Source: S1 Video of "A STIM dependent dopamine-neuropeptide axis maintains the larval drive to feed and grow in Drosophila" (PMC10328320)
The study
The authors work with Drosophila melanogaster larvae, including a null mutant for STIM, a calcium sensor protein of the endoplasmic reticulum. They measure feeding and growth at set ages after egg laying and test the part played by STIM and by a group of dopaminergic neurons.

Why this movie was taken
It belongs to an assay in which mouth hook contractions are counted by eye as a measure of feeding. This is the wild-type control, Canton-S (CS), 70-74 h after egg laying. According to the methods, one to three larvae are placed in a drop of 2% yeast solution in a petri dish and filmed for 30 seconds on a stereo microscope. One view, no fluorescent marker; colours are those of the ordinary light image. The file has 100 frames; no clock is printed and the frame interval is not stated. Printed scale bar 2.0 mm.

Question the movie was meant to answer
Do the mouth hooks of a wild-type larva of this age contract during the recording, and if so how often and how regularly?

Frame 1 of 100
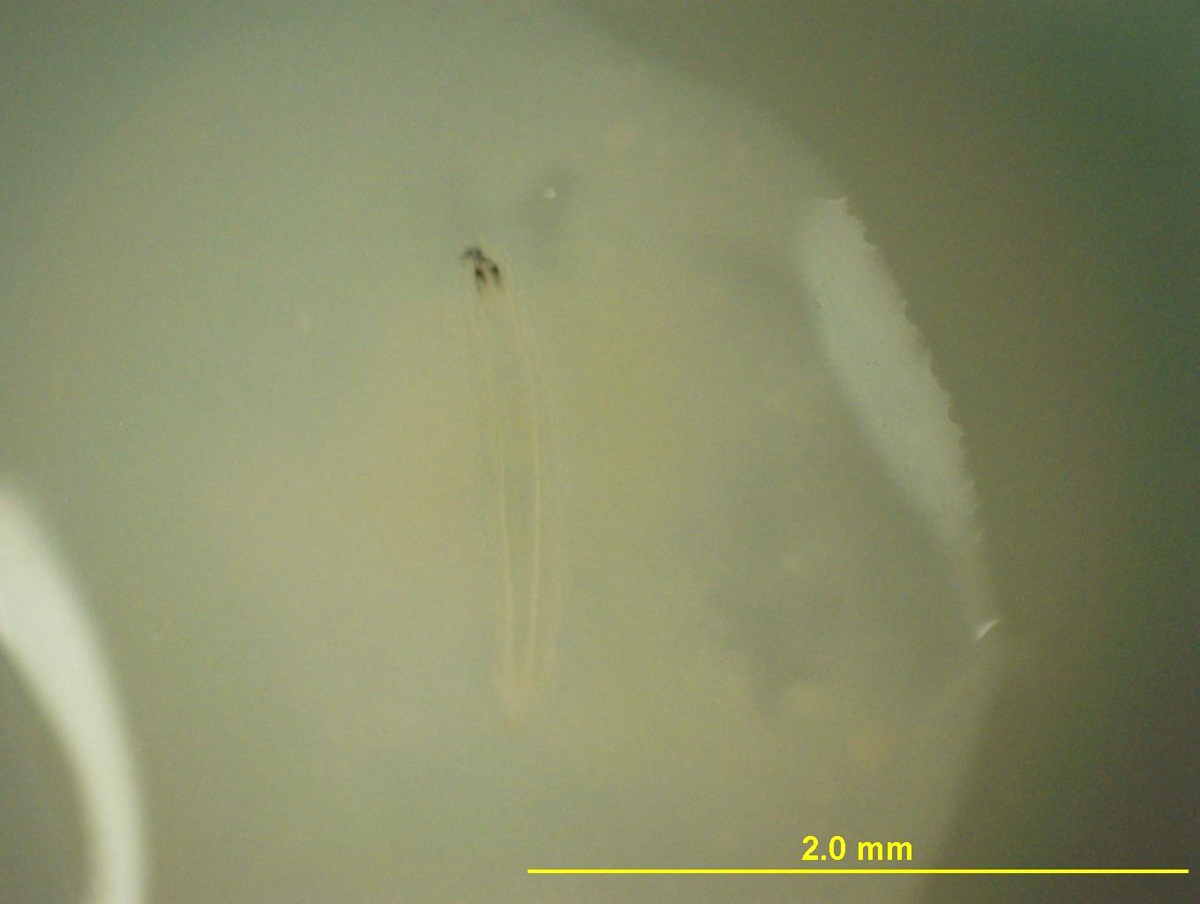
This is a wild-type larva in yeast suspension, with the hardened, dark feeding skeleton of its head visible through the transparent body wall. The mouth hooks form its front tip, and the paired darker pieces behind them belong to the rest of the cephalopharyngeal skeleton. The two pale lines running toward the tail are most likely the dorsal tracheal trunks, bright because they are filled with air. The visible body is about 1.4 to 1.5 mm long, a small larva near the second-to-third instar transition expected at this age.

From other work, rhythm-generating circuits in the subesophageal zone drive three sets of feeding muscles: elevators and depressors that swing the hooks up and down, dorsal protractors that tilt the head, and cibarial dilators that pump in food (PMC4529123). STIM senses falling calcium in the endoplasmic reticulum and opens Orai channels in the plasma membrane, and the study asks whether feeding needs this in dopaminergic neurons. This Canton-S animal has intact STIM, so it sets the normal rhythm.

The larva now lies extended and gently curved, with the hook tips angled to one side of the head. One frame cannot show whether this is protraction, retraction or rest, nor whether food is being swallowed; repeated displacement of the hooks relative to the body would reveal the rhythm.

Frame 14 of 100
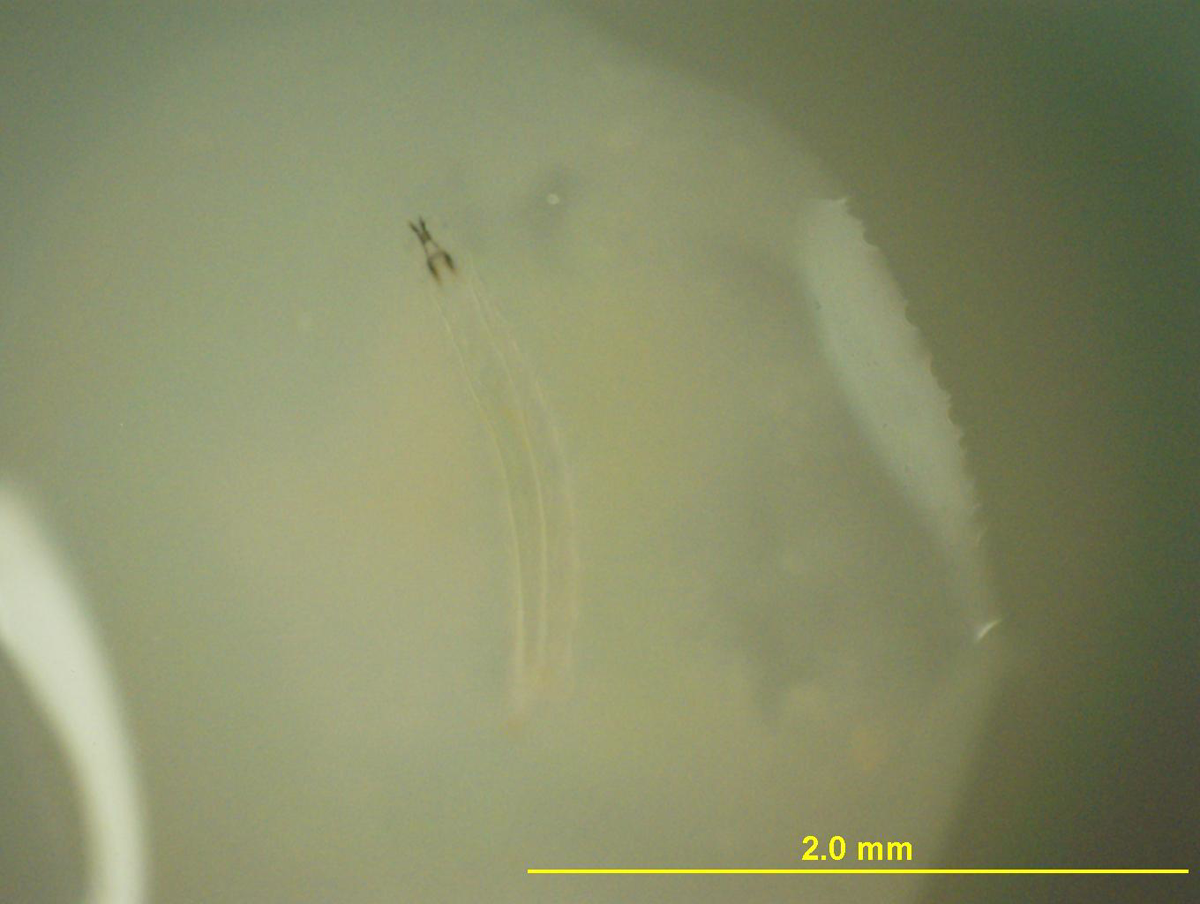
The larva is making repeated feeding strokes in which the head reaches forward, the hooks close and the head draws back. Its feeding skeleton is forward at frames 5, 9-10 and 14 and further back at 2-3, 7 and 12, an excursion of roughly 0.1 mm. The tail stays nearly in place, so this is not crawling or drift.

The hooks close once per stroke. Flexed at frame 1 and straight by 3, they are short again at 6 and 11 and long at 8-9 and 12-14; each closure cuts the visible skeleton from about 0.19 mm to 0.15-0.16 mm. The tips diverge at full reach and the hooks are folded one frame later, as the head starts back. Hook depressors therefore probably fire at the turn from protraction to retraction, and elevators reopen the hooks near the rear of the stroke, an order that would suit scooping food toward the mouth.

Closures at 1, 6 and 11 are five frames apart, an even rhythm, though no rate in seconds follows without a frame interval. The front body also curves more to one side by frame 14, probably through unequal body-wall contraction as the head searches. Swallowing is not visible.

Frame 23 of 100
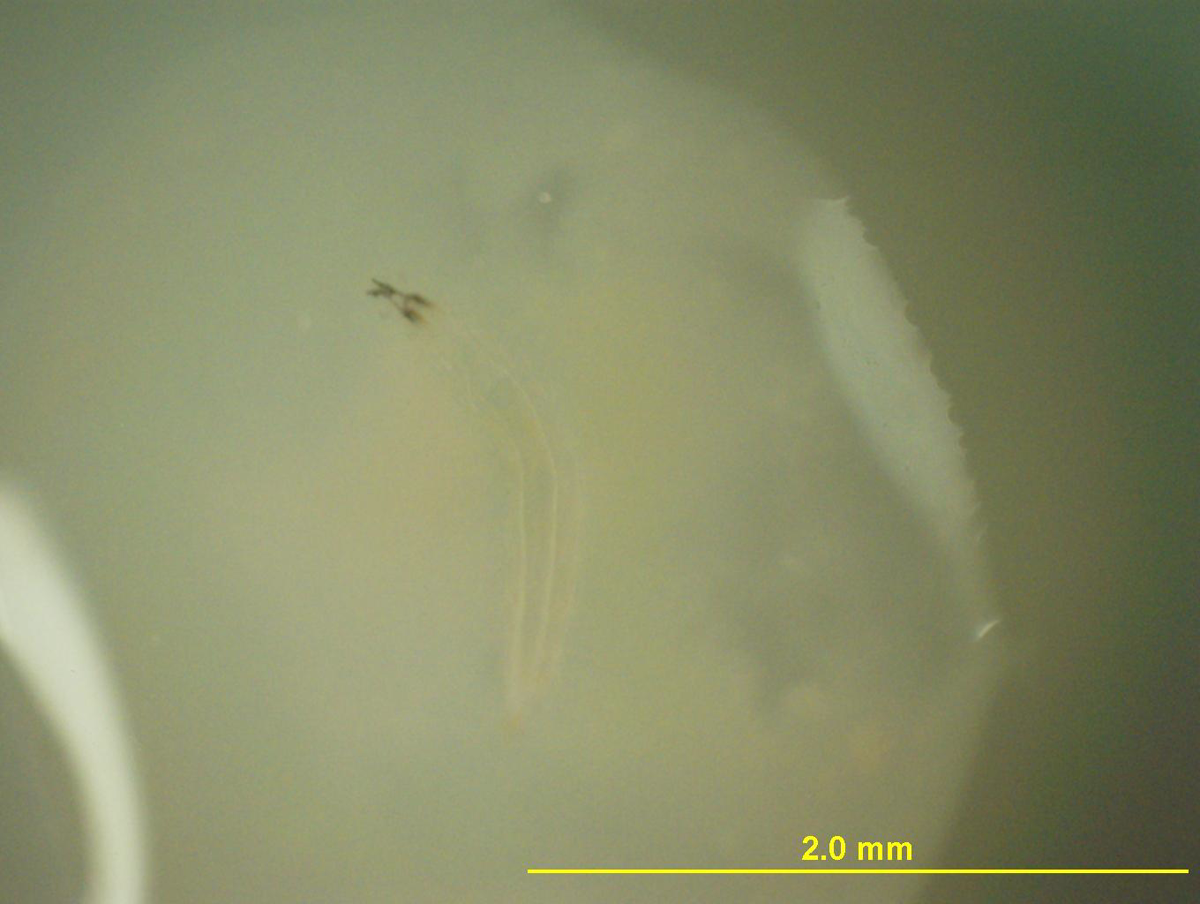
The larva makes two more hook closures on the five-frame beat and then swings its head sharply, so feeding movements and steering now overlap. The feeding skeleton is forward at frames 14-15, drawn back by roughly 0.11 mm at 17, forward again at 19-20 and back at 21. The hooks are short at 15-16, straight at 17-20 and short again at 21, with the visible skeleton falling from about 0.19 to 0.17 mm. Each closure again follows full reach as the head retreats, which supports the order seen earlier.

Between frames 21 and 23 the head turns by roughly 35-40° toward the inside of the existing curve while the tail holds its place, and the hooks are again spread at the tip. Longitudinal body-wall muscles on the inner side of the front segments probably shorten more than those opposite; in other work, such head sweeps come from asymmetric motor activity in the thoracic segments. The tip moves about 0.19 mm, more than a stroke does, so this displacement alone should not be counted as a mouth hook contraction.

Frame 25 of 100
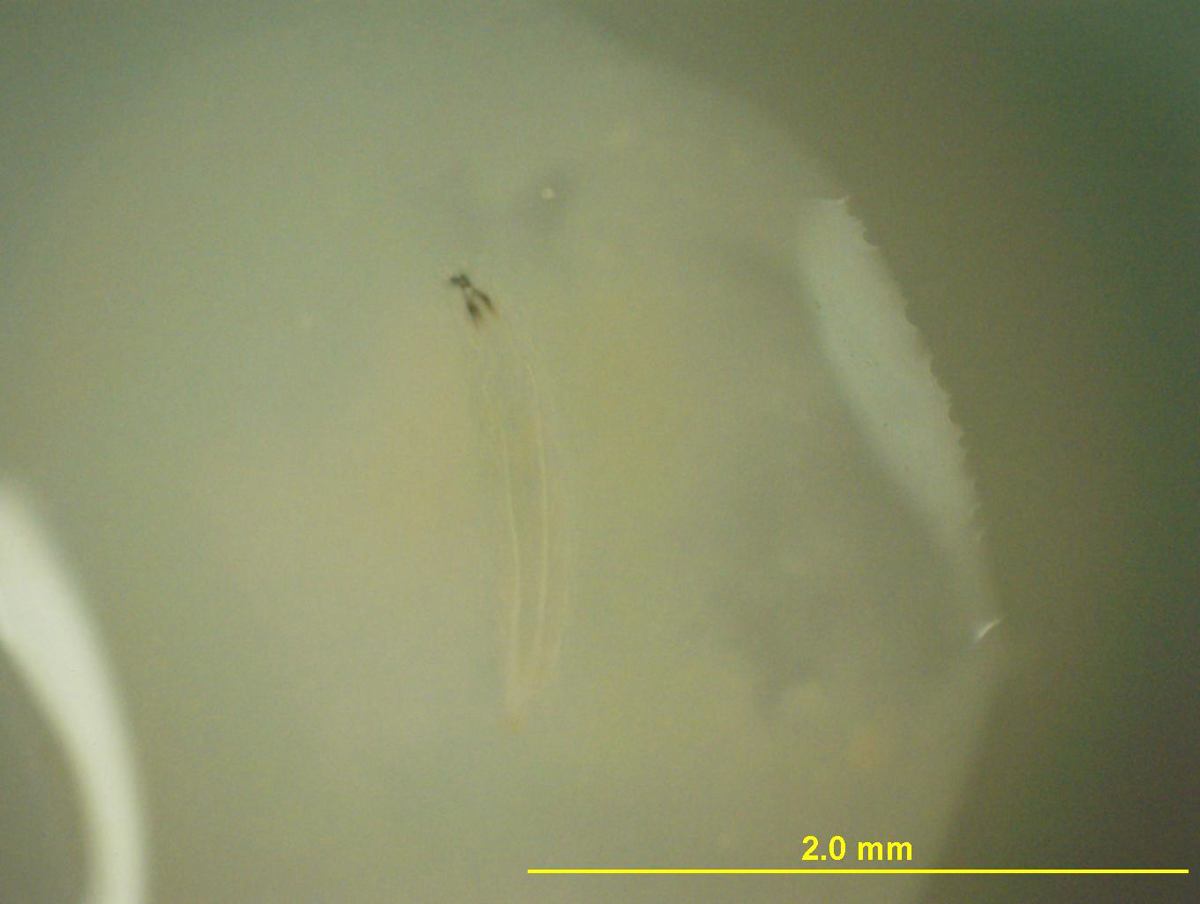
The larva ends its head sweep and closes its hooks, so this interval contains one mouth hook contraction combined with a steering movement. Between frames 23 and 24, the spread hooks fold into a compact, sideways-angled tip and the visible feeding skeleton shortens by roughly 0.04 mm. They stay folded at frame 25. Hook depressors probably act here, although tilt of the head could also foreshorten the hooks.

The head also swings back by roughly 25-30°, with most of its displacement in the first frame step, while the tail stays in place. The front body shortens as it straightens, and its tracheal trunks bend sharply behind the head at frame 24, then smooth out by 25. Anterior longitudinal muscles therefore probably contracted, then eased, as the bend relaxed.

This closure comes only three frames after the one at 21, sooner than the even five-frame spacing before it, so the stroke during the sweep came early. Shape change of the hooks, rather than head displacement, is the safer basis for counting.

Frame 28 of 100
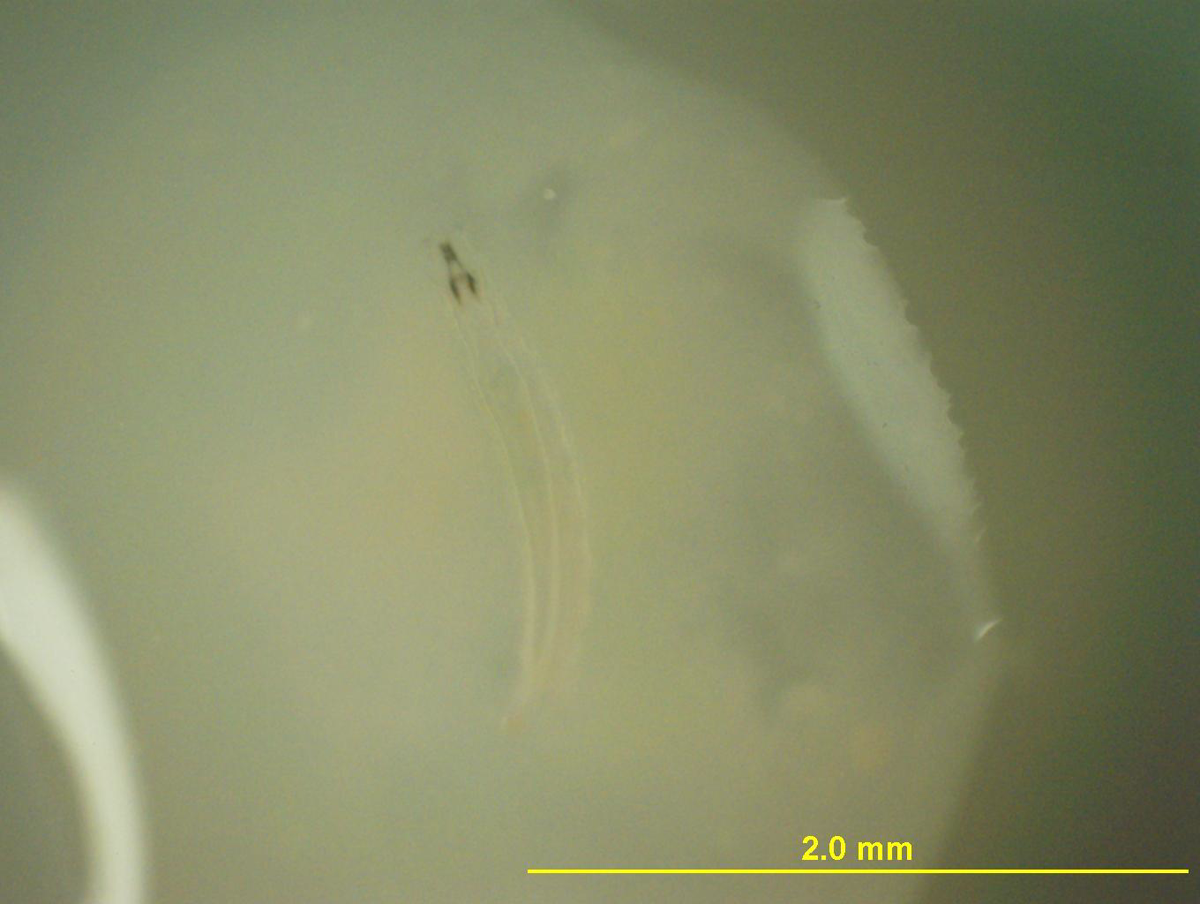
The larva completes the recovery half of its stroke: the folded hooks reopen and the feeding skeleton is pushed forward again. The hooks stay compact and angled at frame 25, begin to swing forward at 26 and are in line with the skeleton by 27, so they were folded for about three frames (24-26). The rear of the skeleton advances too, by roughly 0.08 mm by frame 28, while hook opening adds about 0.03 mm in length. Hook elevators and skeleton protractors are therefore probably active almost together, as depressors and retractors relax.

Reopening begins when the skeleton is furthest back, at 26, and it then advances with the hooks open, the same order as in the first strokes. The head is still moving forward at 28, so this reach is not yet complete.

The front body also lengthens and leans back toward the inner side of its curve as the midbody bows outward, with the tail still in place. Anterior muscles probably relax while internal fluid pressure extends the head. The sideways part of this displacement is probably steering, so hook opening remains the better sign of a feeding stroke.

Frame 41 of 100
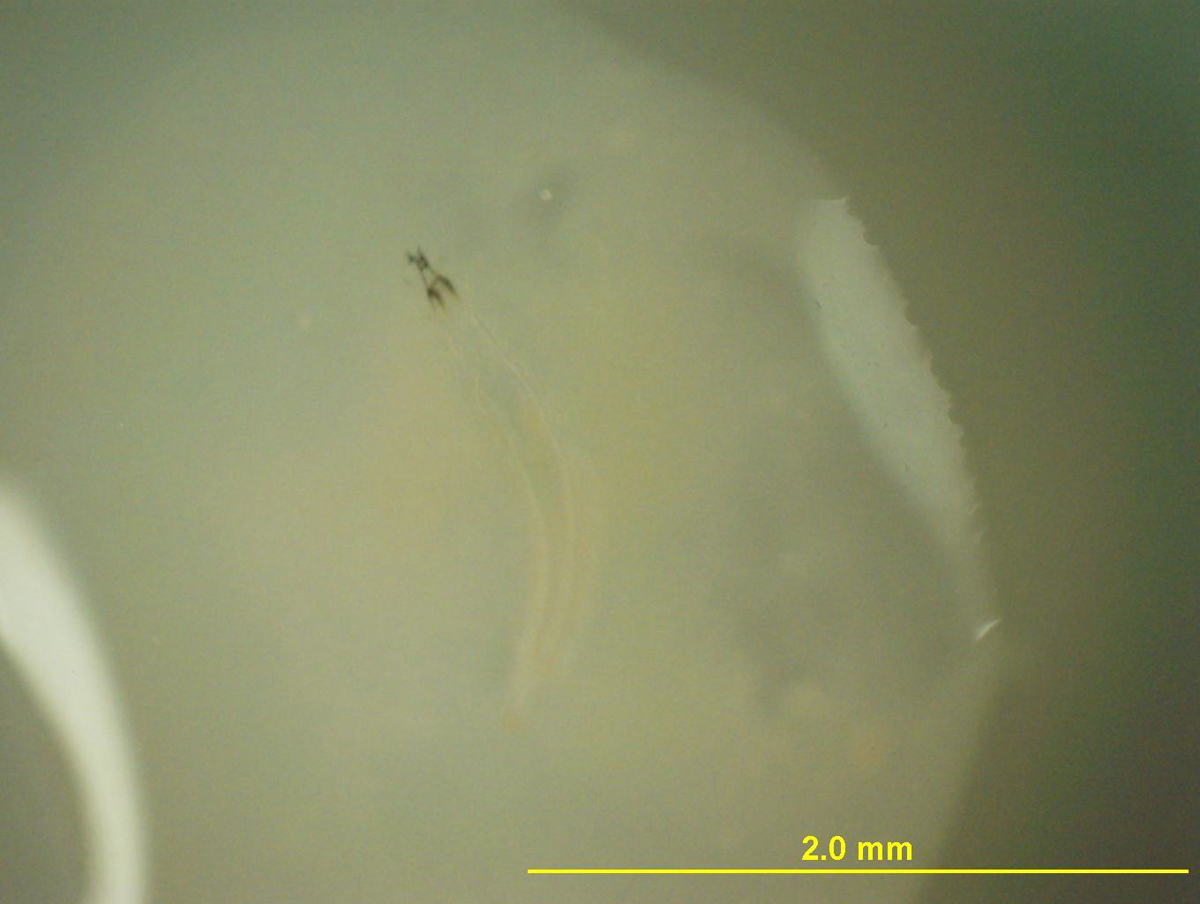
The larva keeps up its feeding rhythm and finishes the interval by steering. Its feeding skeleton reaches forward at frames 29-30, 34-35 and 39-40 and is drawn back by roughly 0.1 mm at 32 and 37, while the tail moves much less. Protractors and retractors therefore probably still alternate about every five frames.

The hooks close with each stroke: they are short at 30-31 and again at 36, when the visible skeleton falls from about 0.19 to 0.16-0.17 mm, and straight by 32 and 37. Folding again comes at or just after full reach. The closed hooks look short with their tips splayed rather than swung to one side, as expected when hooks that move up and down are seen from above.

By frame 41 the front body bends about 10° further toward the inner side of its curve, probably through uneven contraction of body-wall muscles, and the skeleton has begun to retreat. One hook tip already turns outward and the skeleton is slightly shorter, so the next closure is probably starting as the head bends.

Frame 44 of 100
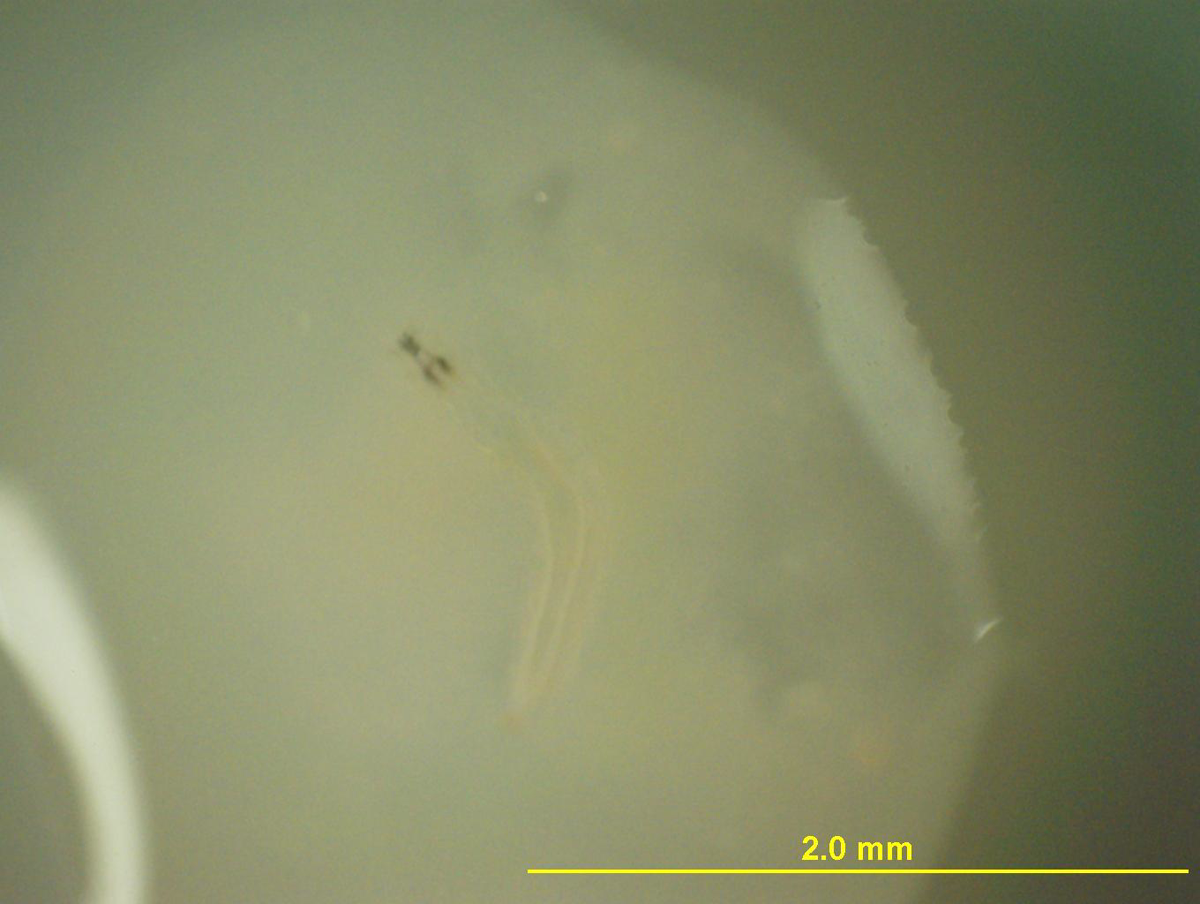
The larva pulls its head back and bends its front body further inward while its hooks close and begin to reopen. The feeding skeleton retreats by 0.07-0.09 mm per frame, about 0.24 mm in all, and its axis turns roughly 15°, while the tail holds its place, so this is neither backward crawling nor drift.

The head-to-tail path shortens by roughly 0.2 mm and the tracheal trunks curve more sharply around the midbody. Front longitudinal muscles therefore probably contract on both sides, more strongly on the inner side, although some shortening could be tilt in depth.

The hooks are short with splayed tips at frames 42-43, when the visible skeleton measures about 0.165 mm, and look longer by 44, although the head is going out of focus there. This closure follows the one at 36 by about six frames, close to the earlier beat, so the feeding rhythm continues while the body-wall muscles bend the head. The hooks again close as the head retreats, now during a much larger retraction.

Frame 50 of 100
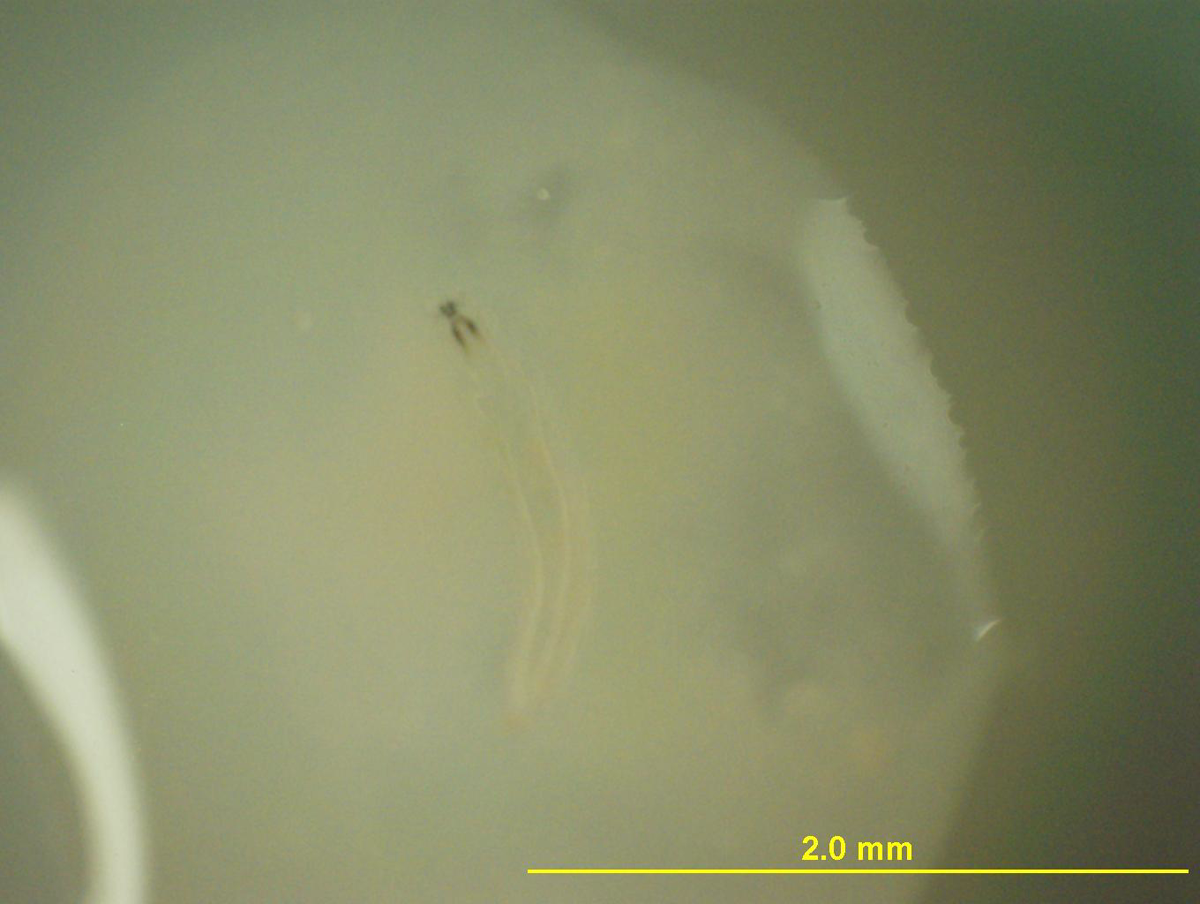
The larva completes its inward bend, then reverses it and closes its hooks as the front body straightens. From frame 44 to 45 the head draws back another 0.07 mm and turns roughly 13° further inward; the feeding skeleton then advances by roughly 0.11 mm by 47. From 47 to 50 the head mainly swings outward, and the skeleton's axis turns back about 30° in all after 45. The tail stays in place and the tracheal trunks smooth into a gentler arc, so the inner longitudinal muscles probably relax, with help from internal pressure or outer-side contraction.

The hooks are long at 45-46, when the head is furthest back and blurred, probably because it lies out of the focal plane. Their tips spread at 47, then they shorten at 48 and are folded at 49-50, while the skeleton's visible length falls by roughly 0.04 mm; head tilt may add to this.

This is one closure, about six frames after the one at 42-43. The stroke is therefore somewhat slower than the five-frame beat, but the rhythm did not stop during the bend.

